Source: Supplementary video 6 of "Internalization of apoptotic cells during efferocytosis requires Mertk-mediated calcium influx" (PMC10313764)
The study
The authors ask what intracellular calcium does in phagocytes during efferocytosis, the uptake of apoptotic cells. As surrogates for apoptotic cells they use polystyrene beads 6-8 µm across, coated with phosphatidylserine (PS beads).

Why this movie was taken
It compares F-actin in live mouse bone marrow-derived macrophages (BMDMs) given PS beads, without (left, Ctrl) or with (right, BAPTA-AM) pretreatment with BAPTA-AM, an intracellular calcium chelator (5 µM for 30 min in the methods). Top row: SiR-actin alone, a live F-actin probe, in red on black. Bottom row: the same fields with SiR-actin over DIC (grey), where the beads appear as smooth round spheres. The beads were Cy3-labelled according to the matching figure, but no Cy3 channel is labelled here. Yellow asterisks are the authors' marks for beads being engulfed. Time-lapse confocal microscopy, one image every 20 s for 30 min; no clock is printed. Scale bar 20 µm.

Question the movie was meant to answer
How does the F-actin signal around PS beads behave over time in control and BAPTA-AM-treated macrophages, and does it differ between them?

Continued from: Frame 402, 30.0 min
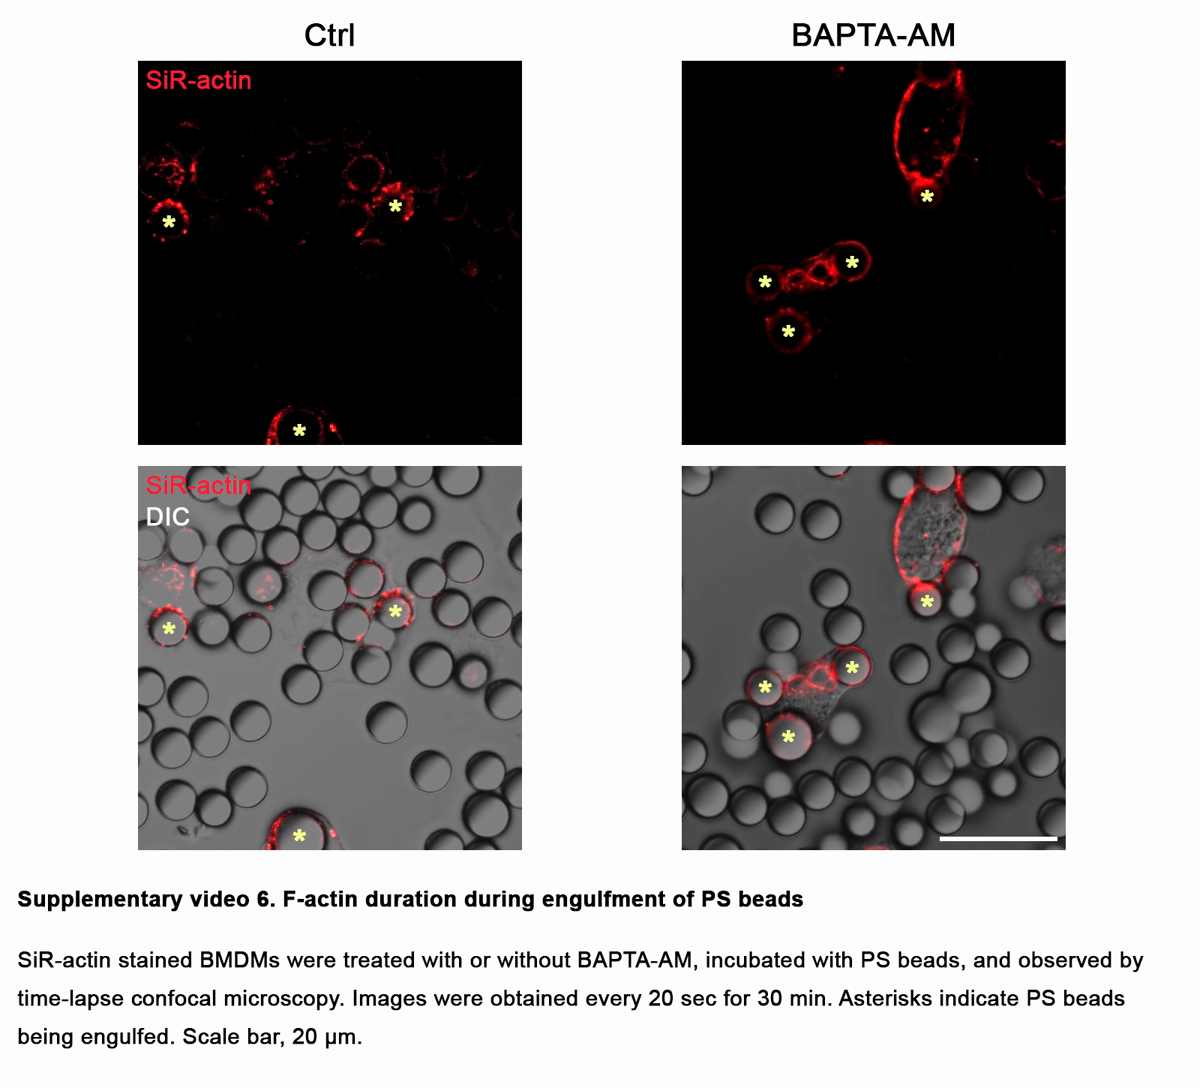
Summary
Macrophages probably detect PS on each bead, assemble F-actin into a cup, then dismantle it. Both conditions began without cups at 0.0 min. The central control macrophage formed a ring on its first bead by 6.1 min, which faded by 7.4 min, while a second cup assembled beside it by 8.8 min and faded by 10.1 min. The third and fourth followed and faded (12.8–14.8 and 15.5–17.7 min). Each of these first four waves stayed above half its peak for only about 1.4–2.4 min. Clearance was not always final: the second bead regained actin from about 11 min and carried a bright crescent until about 26 min, the third bead regained a full ring by 29 min, and the last two marked cups were still clumpy at 30.0 min.

The BAPTA-AM-treated elongated macrophage recruited actin by 4.7 min, so calcium buffering did not block assembly. Its end and flank beads then kept rims to the end, about 26 and 23.5 min after marking, apart from dimming around 13.2 min that was mostly a focus effect. These rims were not static: actin crept around the end bead until it covered the whole circumference near 24 min, and the two beads were drawn from about 18.5 to 15 µm apart. A third bead also kept a rim, incomplete on its far side. The upper cell held dense actin at one narrow bead contact that never advanced after about 10 min.

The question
The movie answers this partly. Control F-actin around PS beads usually came in short waves, gone within minutes (6.1–10.1 min), though it could return. With BAPTA-AM, actin also gathered around beads but stayed and kept increasing: the same beads carry rims at 7.4, 19.9 and 30.0 min. The behaviours therefore differ in duration more than in recruitment.

The cause is less certain. Slow extension of the BAPTA-AM cups is visible, so delayed closure explains at least part of the persistence; slower disassembly, perhaps through less calcium-dependent filament severing, is possible but untested. In the study's membrane-marker movie of J774A.1 cells, a marked BAPTA-AM bead likewise stayed in an open-looking cup throughout while control beads were enclosed. Elsewhere, BAPTA-AM did not reduce engulfment of apoptotic cells by macrophages but blocked phagosome acidification [PMC9184625], so slower uptake need not mean failed uptake. The contrast is also a tendency, because the large lower control bead kept actin for most of the movie and two control beads regained it. Few cells and one optical plane limit the comparison.

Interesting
1. Control cups are often clumpy or beaded, whereas the elongated BAPTA-AM-treated cell's rims look smoother (30.0 min). Calcium may promote local actin remodelling, as in the podosome-like actin "teeth" described in antibody-driven phagocytosis [PMC8585483]. Confidence is low to moderate, since cup stage and focus differ. Fast 3D imaging of stage-matched cups, with and without the calcium-dependent severing protein gelsolin, would test this.

2. Two control beads lose their ring and later regain actin (second bead 10.5 to 18.2 min; third bead 14.8 to 29.0 min). Actin may re-form on a finished phagosome, as reported in Syk-deficient cells [PMC7744523], or the first attempt may not have sealed. Confidence is high for the return and low for its cause. An outside-accessible bead label, which fades from view once a bead is sealed in, would separate these.

3. The upper BAPTA-AM-treated cell's podosome-like clumps (0.0 min) become sparse while its cortex becomes more continuous (19.9–30.0 min). Calcium buffering or bead contact may shift actin from adhesions to cortex, or the plane may have moved from the cell's base to its middle as it rounded. Confidence is moderate for the change and low for its cause. Vinculin imaging at the basal plane, with no-bead and rapid-wash-in controls, would help.

